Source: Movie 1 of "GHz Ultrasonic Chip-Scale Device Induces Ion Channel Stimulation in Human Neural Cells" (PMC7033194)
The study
The authors build a silicon chip with aluminium nitride transducers that emit 1.47 GHz ultrasound, and test its effect on SH-SY5Y human neuroblastoma cells treated with retinoic acid for 48 h to make them more neuron-like. The cells grow on a glass coverslip placed over the chip, with a thin liquid layer (about 10 µm) between.

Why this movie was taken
It is a sample recording at 5 V drive (0.3 W/cm²), apparently on the chip with transducers on both faces. Cells are loaded with the calcium dye Fluo-8 AM (greyscale, brighter when calcium rises) and imaged with a 10X objective at about 45 frames per second. It is one panel, a cropped region with a few cells, raw and unprocessed, with printed labels for before, during and after stimulus. Playback is 8X; about 20 s before, then one 20 s continuous stimulus, then a post-stimulus period (about 50 s in the standard protocol). No clock or scale bar.

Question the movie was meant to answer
Does the calcium signal of these cells differ between the periods before, during and after ultrasound, and if so, in which cells and when?

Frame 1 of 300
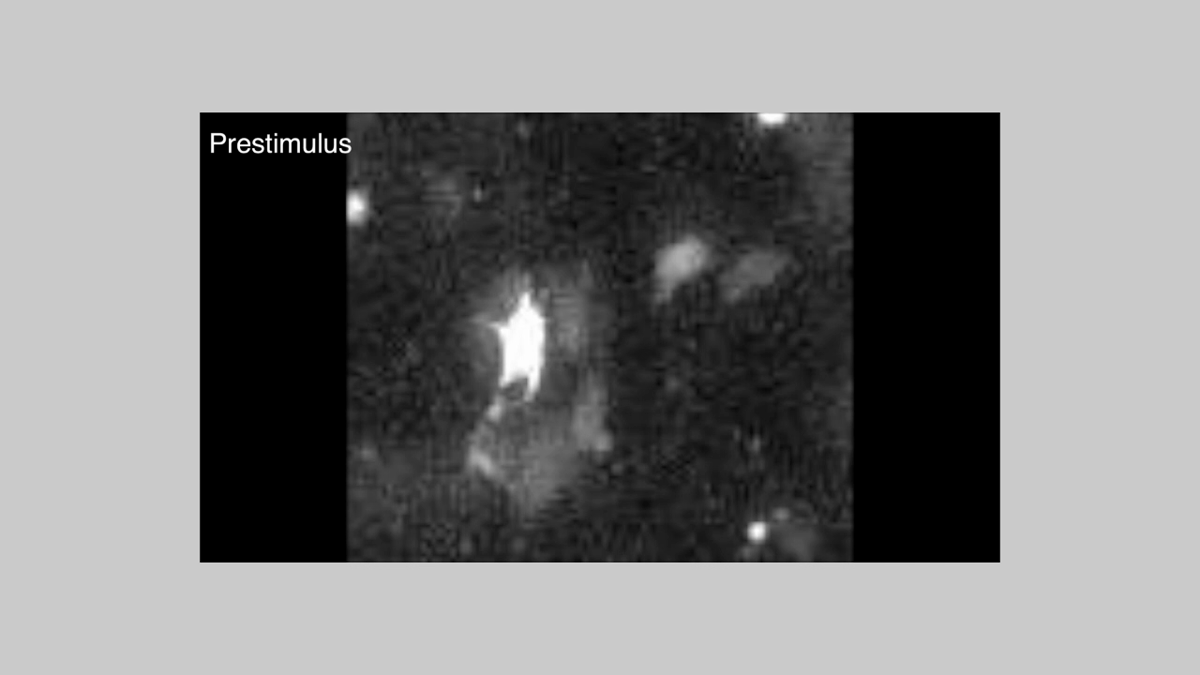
These SH-SY5Y neuroblastoma cells, pushed toward a neuronal form by 48 h of retinoic acid, normally hold cytosolic calcium near 100 nM, with pumps and exchangers working against a roughly ten-thousand-fold gradient from the medium and a large store in the endoplasmic reticulum. Opening channels in the plasma membrane or the store lets calcium flood in within a fraction of a second to seconds; clearance takes longer. Esterases inside living cells trap Fluo-8, which brightens as it binds calcium. The experiment asks whether 1.47 GHz ultrasound disturbs this balance, perhaps through membrane tension, fluid streaming or mild heating.

Before the stimulus, the cells are already unequal. One angular cell with short, pointed processes is so bright that its signal looks saturated, so a further rise there could be hidden. It may be in a spontaneous calcium rise, chronically overloaded, or simply rich in dye; one frame cannot separate these. Its flattened neighbours and a separate pair of cells are much dimmer, consistent with resting calcium, and have room to report an increase. The small, compact bright bodies near the edges are probably rounded, unhealthy cells or fragments. Baseline stability remains to be seen.

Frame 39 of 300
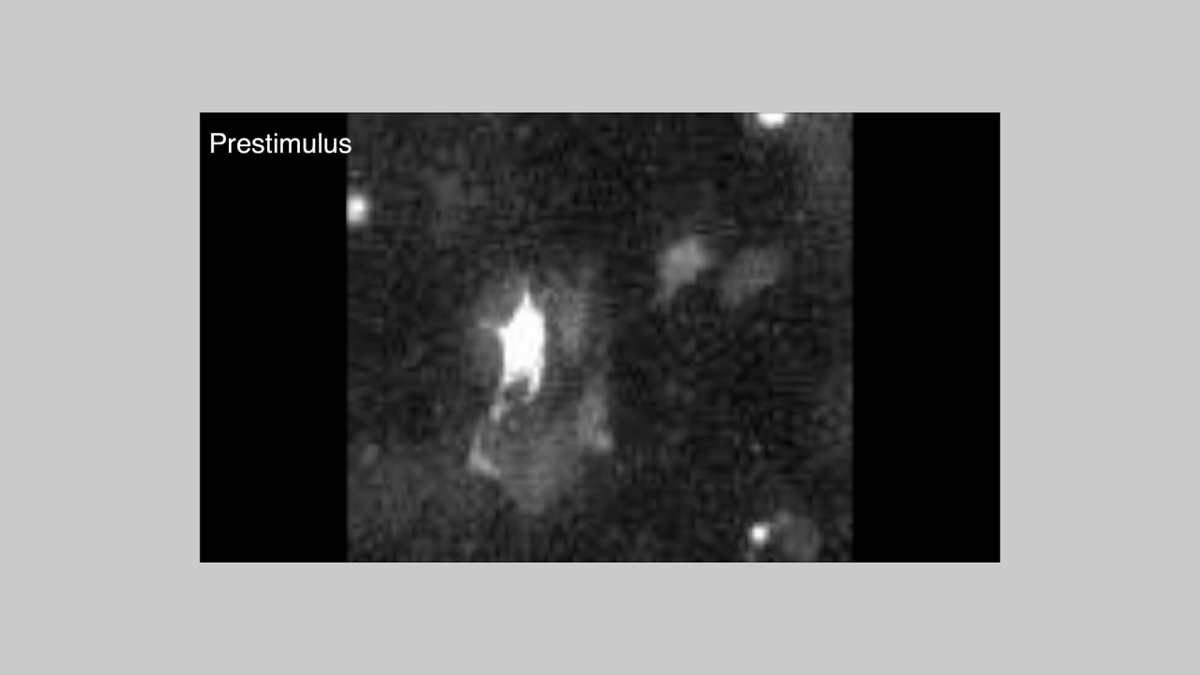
One cell appears to be clearing calcium before any ultrasound. The brighter cell of the separate pair loses about a quarter of its Fluo-8 signal early in the interval, over roughly six seconds, then holds at the lower level. The fall covers the whole cell while its partner and the flattened cells lose far less, so bleaching, dye leakage or a general focus change cannot easily explain it. It may be the tail of a spontaneous calcium rise that began before recording; a focus change confined to this cell is the main alternative. If so, these cells can change their calcium unprompted.

Elsewhere the cells hold calcium roughly steady: pumps and exchangers balance the leak into the cytosol, no cell fires an abrupt transient, and no wave passes between neighbours. The flattened cells around the bright one keep about the same weak signal, apart from a slight fade shared with the background.

The angular cell stays saturated throughout, which makes a brief spontaneous spike less likely and favours sustained high calcium or heavy dye loading. Clipping would still hide moderate swings. The dim neighbours are the better reporters once the stimulus begins.

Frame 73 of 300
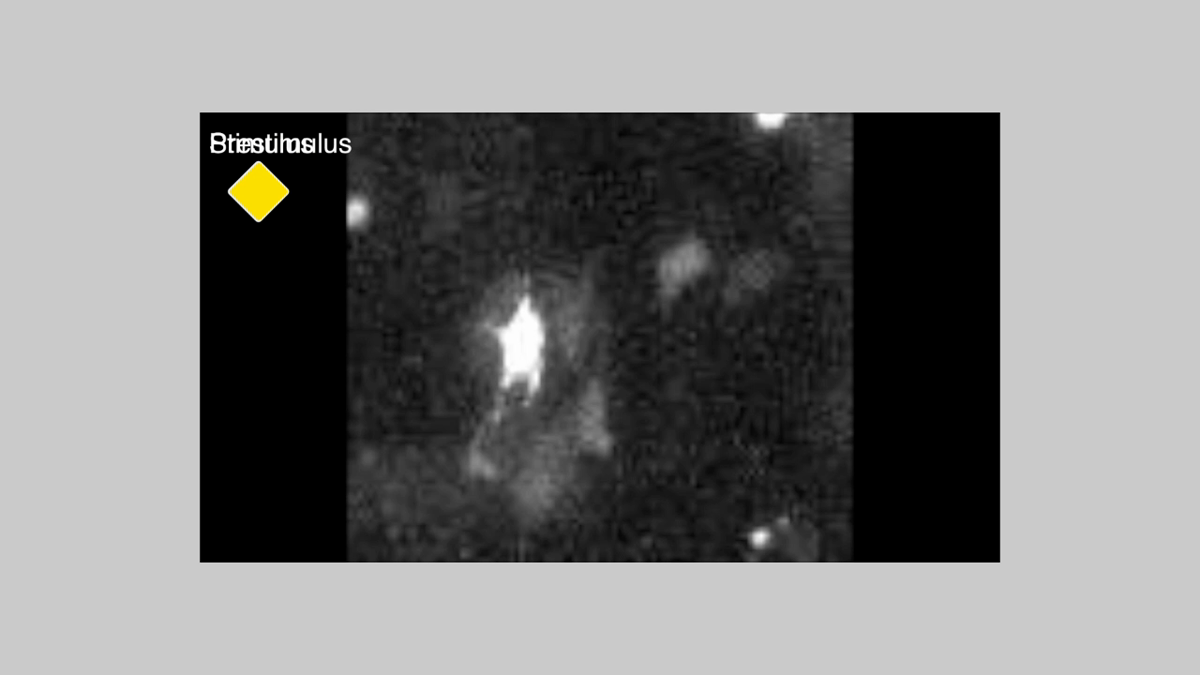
The cells reach stimulus onset without a clear calcium transient, so entry and leak into the cytosol stay close to balanced by pumping and exchange. The brighter cell of the pair remains at its new lower level with no further steady fall. That suits a cell that has finished clearing a spontaneous calcium rise better than bleaching, which would have kept dimming it.

Its fainter partner drops in one abrupt step early in the interval, at the same instant as the strand's foot and the faint isolated cell above. A change so sudden and simultaneous in separate cells is more likely a small shift of the sample or focus than calcium clearance. The lowest flattened cell brightens by under a tenth in the last few seconds before the marker. This may be a slight calcium rise or the same refocusing, but it precedes the marker.

No rise travels between cells, and the angular cell remains clipped and unreadable. The stimulus is only just starting here. That says little about sensitivity: channels could open within milliseconds, but visible calcium accumulation, store release or warming may need longer.

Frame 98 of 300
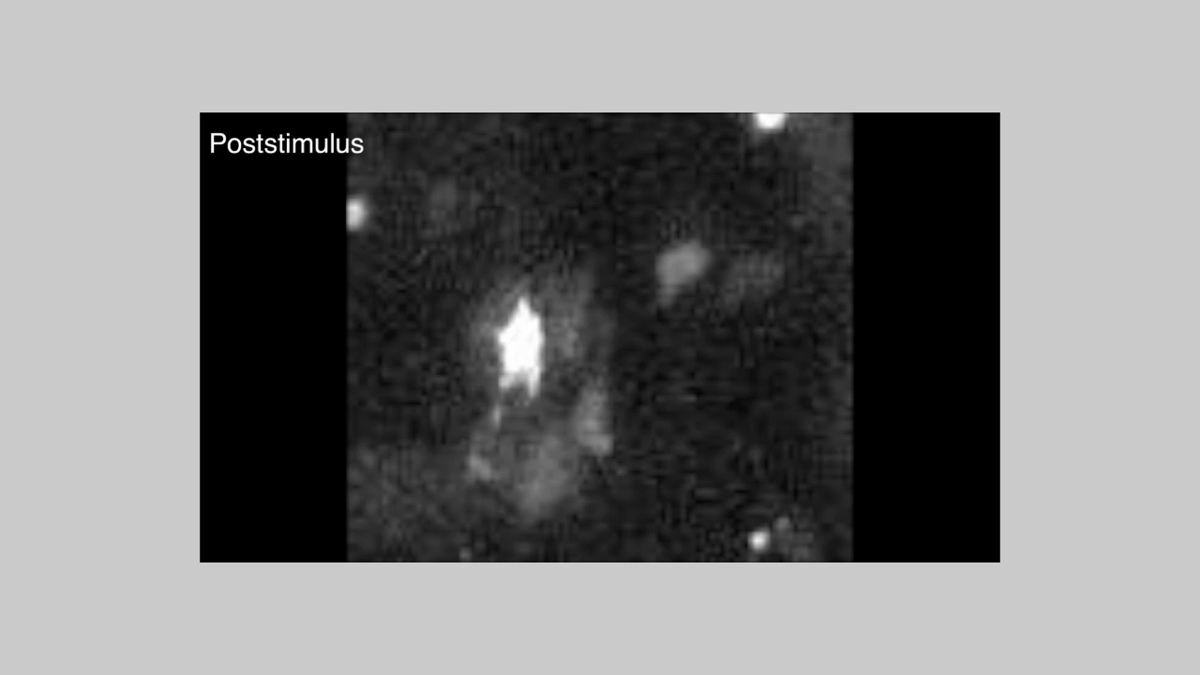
The cells pass through the marked stimulus without a clear calcium rise: entry and store release never visibly outrun pumping and exchange. The dim flattened cells, which have room to brighten, keep nearly the same weak Fluo-8 signal. The lowest one looks marginally brighter near the end, but no more than frame-to-frame fluctuation. The separate pair also stays near its pre-stimulus level, and no wave crosses between cells.

The angular cell's body remains saturated, but its thin side process and the foot of the strand below it are less clipped, and both become slightly fainter. This gives no support for a large calcium rise there, although bleaching or focus drift could explain the fading.

Ultrasound may be too weak to open enough channels in these cells, or its effect may be delayed. The marker lasts only about a third as long as the baseline, shorter than the stated 20 s, so ultrasound may still be on.

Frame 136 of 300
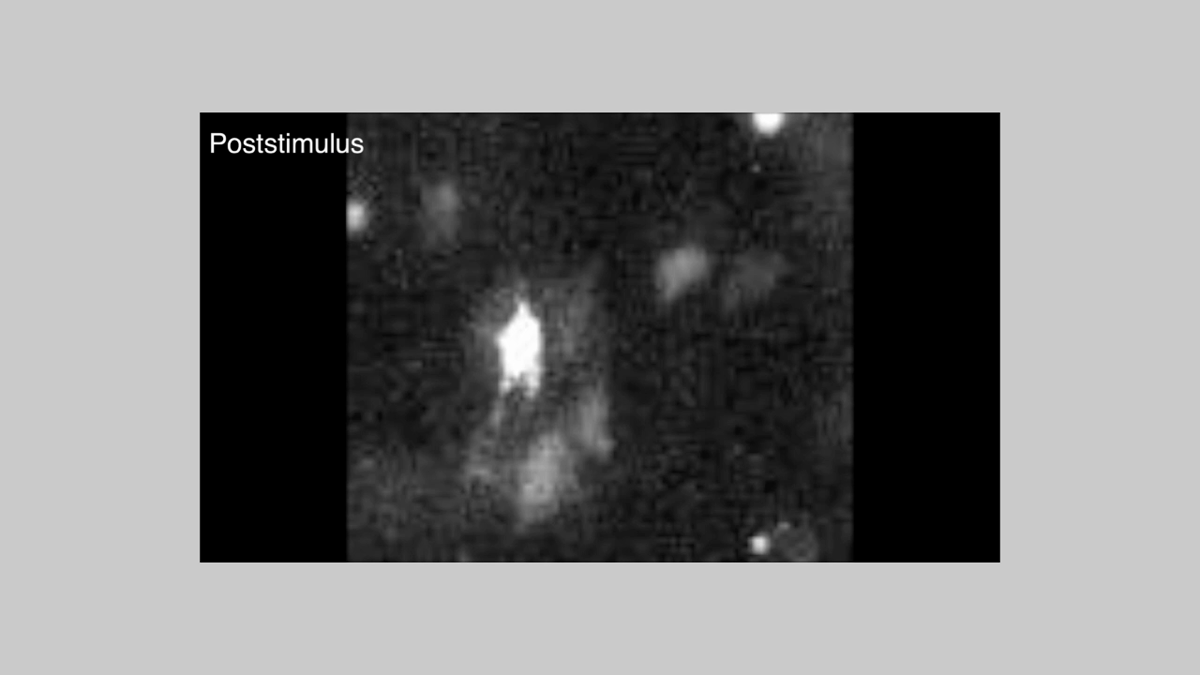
Two cells that do not touch now raise their calcium, starting within about a second of each other: entry or store release is outpacing clearance in each. The faint, isolated cell above the main group brightens abruptly in Fluo-8, over one to two seconds, holds a plateau, then takes a second step up near the end. The lowest flattened cell leaves its baseline at nearly the same moment but climbs slowly, then accelerates, with signal concentrated in its body. The onset comes about nine seconds after the marker appeared and about three seconds after it vanished.

The separate pair, the other flattened neighbours and the background show no matching jump, so bleaching or a focus shift cannot explain the rises. No wave crosses the gap. The shared start could reflect a common trigger, such as delayed ultrasound action or a released messenger like ATP, or it could be chance with only two cells. The different shapes suggest different routes: a fast, stepwise rise fits bursts of entry or store release, and a slow accelerating one fits gradual leak that recruits more release. These routes are guesses.

The rises fall under the post-stimulus label; given the short marker, ultrasound may still be on. They favour my earlier possibility of a delayed effect, although spontaneous activity remains possible.

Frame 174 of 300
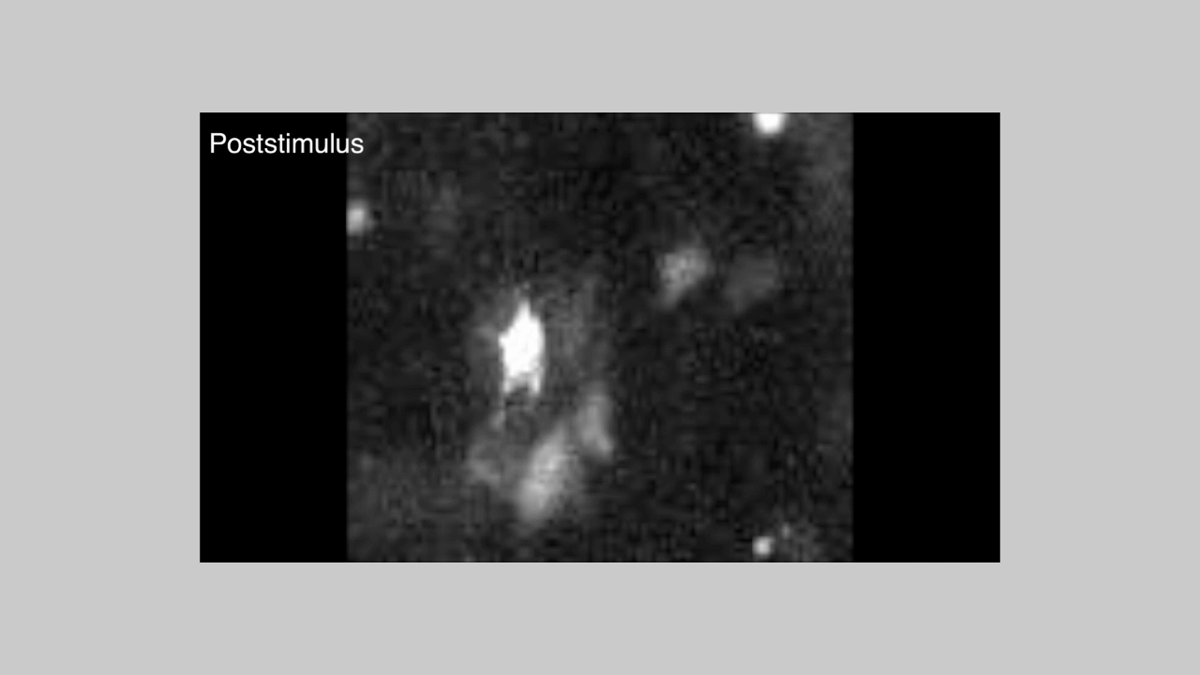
The upper isolated cell is now clearing its calcium: after a brief peak at the start, its Fluo-8 signal fades steadily until the cell is barely visible, so pumps and exchangers have overtaken entry or release. The lowest flattened cell is out of step. It brightens further, peaks around the middle of the interval at roughly twice its starting signal, then gives back only about a quarter of its rise by the end.

Although the two rises began together, each cell ends its own calcium cycle independently, with opposite changes at the same time. That weakens bleaching or a uniform focus shift as the whole explanation. The slow recovery over several seconds fits a reversible rise better than membrane rupture, where calcium would probably stay high or dye would escape. Persistent entry or weaker clearance might hold the lower cell up.

The separate pair stays nearly flat, and no wave spreads. If the stimulus really lasted 20 s from its marker, it would end early in this interval, close to the turn toward recovery, but without a clock that link is tentative.

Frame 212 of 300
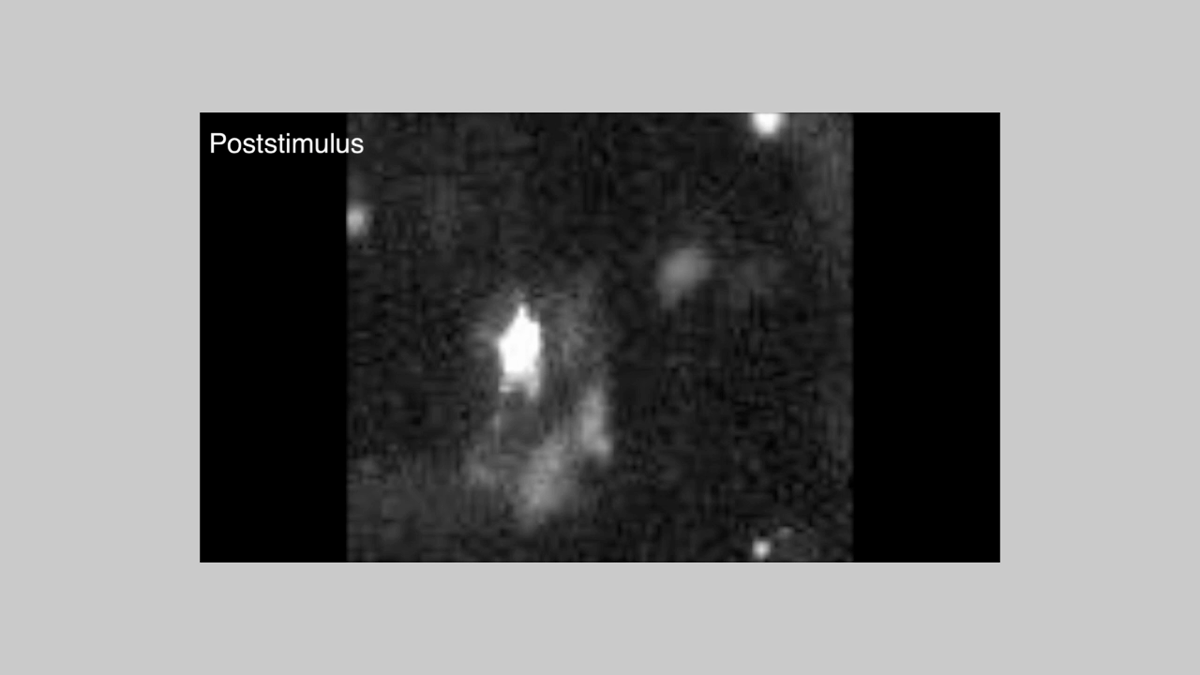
The lowest flattened cell is now clearing its calcium: its Fluo-8 signal falls gradually, somewhat faster at first, but about a third of its rise still remains at the end. Pumping into the endoplasmic reticulum and export across the plasma membrane have probably overtaken entry or release. The smooth decline weakens my idea that persistent entry was holding this cell up; slower or later clearance than in the upper isolated cell fits better.

The compact cell touching it moves the other way. It has crept slightly above its earlier level, and in the last few seconds its signal starts to climb more clearly, so a third flattened cell is probably beginning to load its cytosol while its neighbour empties. Opposite changes in touching cells rule out bleaching or defocus as the main cause of either. The delay could mean a slow signal passing from the lowest cell, or the compact cell reaching its own threshold for release; the overlap alone cannot separate these.

The fainter cell of the separate pair fades toward background, its partner dims, and the short processes below the angular cell's still-saturated body weaken slightly. These continue the slow downward drift, so bleaching, dye leakage or defocus probably contributes. The upper cell does not rise again.

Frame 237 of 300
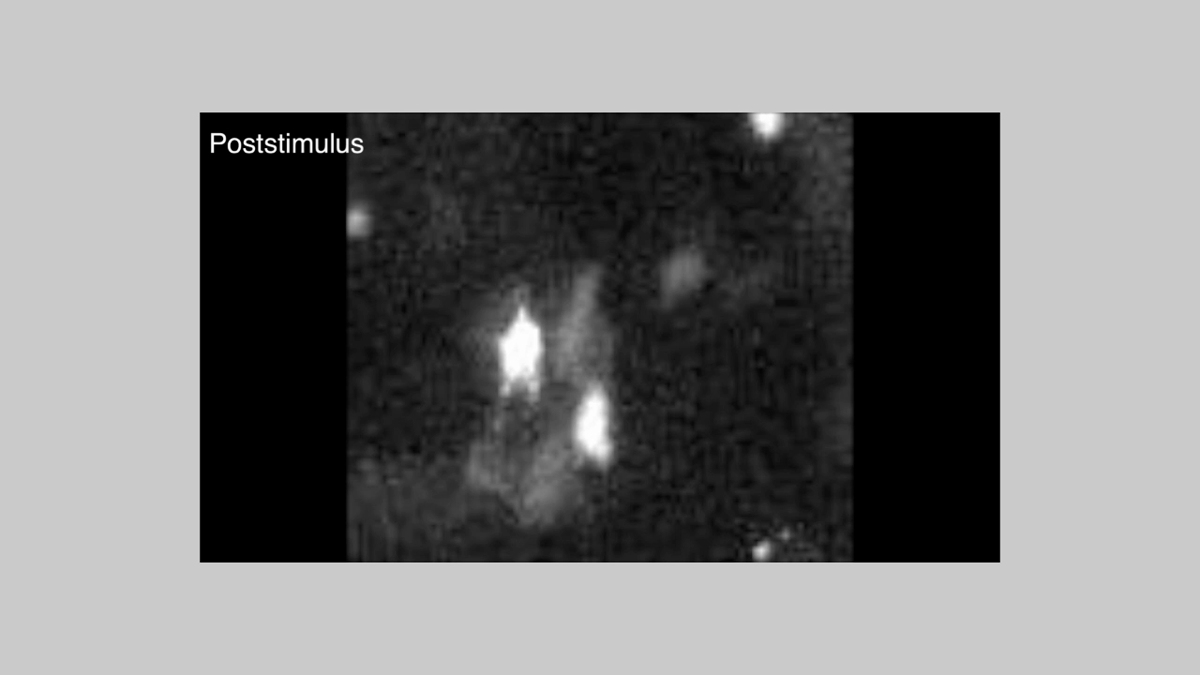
The compact cell touching the lowest flattened cell now has the strongest calcium rise so far: entry or store release is clearly outpacing clearance. Its slow climb turns steep, most of the rise taking only about four seconds, and its Fluo-8 signal is clipped across much of the body by the end, hiding the true peak.

The rise then spreads locally. The faint elongated structure just above, beside the angular cell, brightens from the end nearest the compact cell toward its far tip, the half-rise reaching the tip about three seconds after the compact cell's. This ordered advance suits a calcium wave entering a long process of the same cell, or a neighbour coupled by junctions or released ATP, better than independent firing. SH-SY5Y cells do express the gap-junction protein connexin 43 [PMC5133820], but nothing here shows which route is used.

The lowest cell keeps dimming although it touches the new responder, so the spread is selective, or this cell is still refractory after its own rise. The separate pair also fades, which argues against a general focus or illumination change.

A steepening rise suggests calcium-induced release, though that is a guess. Coming well after the marked stimulus, it fits spontaneous or very delayed activity, or a consequence of the earlier rises, better than direct channel gating.

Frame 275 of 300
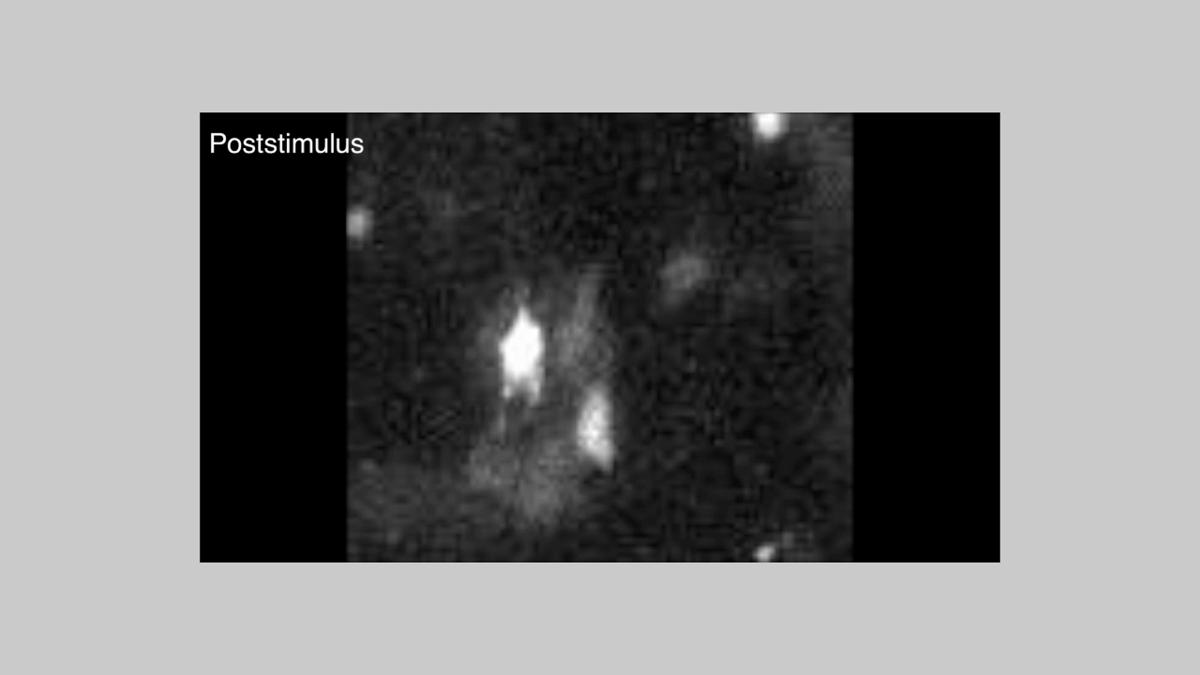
The compact responder is now clearing its calcium, as pumping into the endoplasmic reticulum and export across the membrane overtake entry or release. Its Fluo-8 signal stays clipped early on, then falls gradually. By the end its body is no longer clipped but still keeps about two-thirds of its visible rise. Recovery is much slower than the steep climb, as expected when release or entry is brief and clearance is pump-limited. Saturation hides exactly when the fall began, and dye buffering may prolong it.

The elongated structure goes on rising at first, peaks a second or two after the compact cell reaches its clipped maximum, then fades faster: about two-thirds of its rise is gone by the end. A later peak with quicker clearance fits a wave that reached a thin process, whose large surface for its volume speeds removal, or a separate coupled cell with its own pumps. It does not decide between them.

The lowest cell finishes returning to its starting level despite contact with the responder, so no general wave develops, and the separate pair slowly dims. The partial recovery and retained dye argue against lasting membrane rupture. Staggered, reversible rises in different cells still suit spontaneous activity at least as well as a delayed ultrasound effect.

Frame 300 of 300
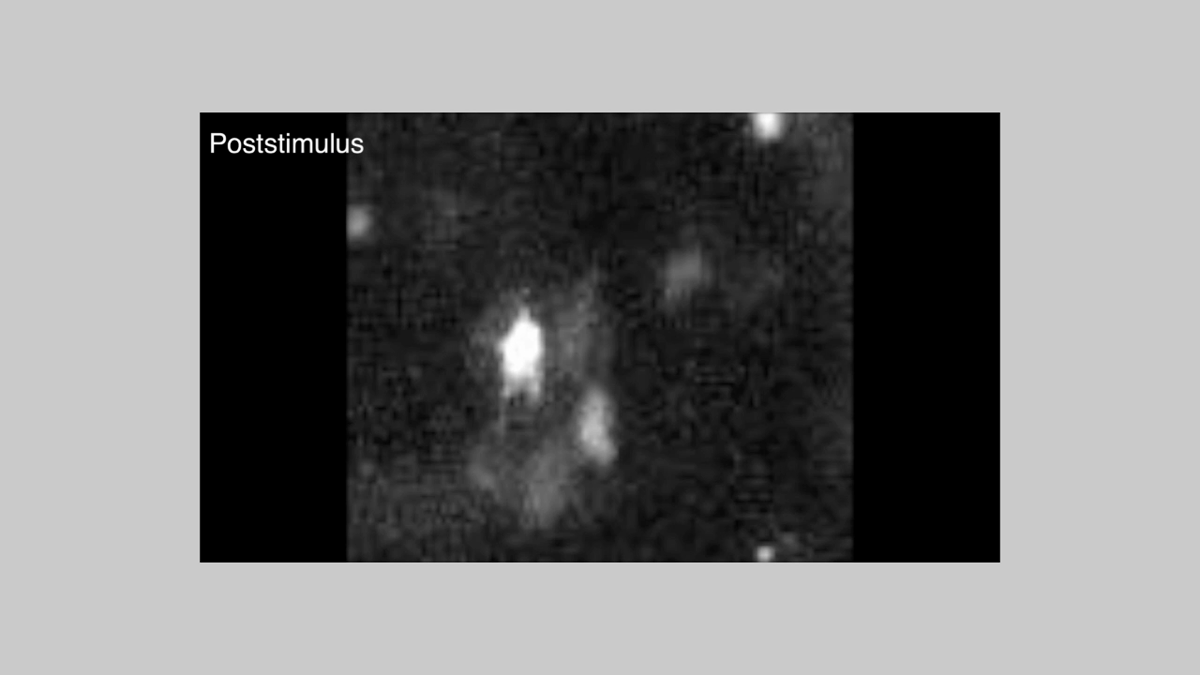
The compact responder keeps clearing its calcium, with pumping and export staying ahead of entry and release. Its Fluo-8 signal falls smoothly with no second rise, but about two-fifths of its visible rise remains, so the recording stops before recovery is complete. The slow tail probably reflects pump-limited removal, perhaps with mitochondria handing back calcium they took up near the peak.

The elongated structure approaches its own starting level first, which still allows either a coupled cell or a process of the same cell. The lowest cell and the separate pair only flicker, so uniform bleaching cannot explain the responder's fall. The angular cell stays clipped and unreadable to the end.

Across the movie, no cell clearly rose before or during the marked stimulus. Two separate cells then began rising within about a second of each other, and the compact cell followed much later, its rise spreading into the elongated structure. That timing permits a delayed, cell-specific ultrasound effect. But one cell of the pair seemed to be clearing calcium before any stimulus, the baseline is short, and there is no unstimulated control here, so spontaneous activity remains possible.

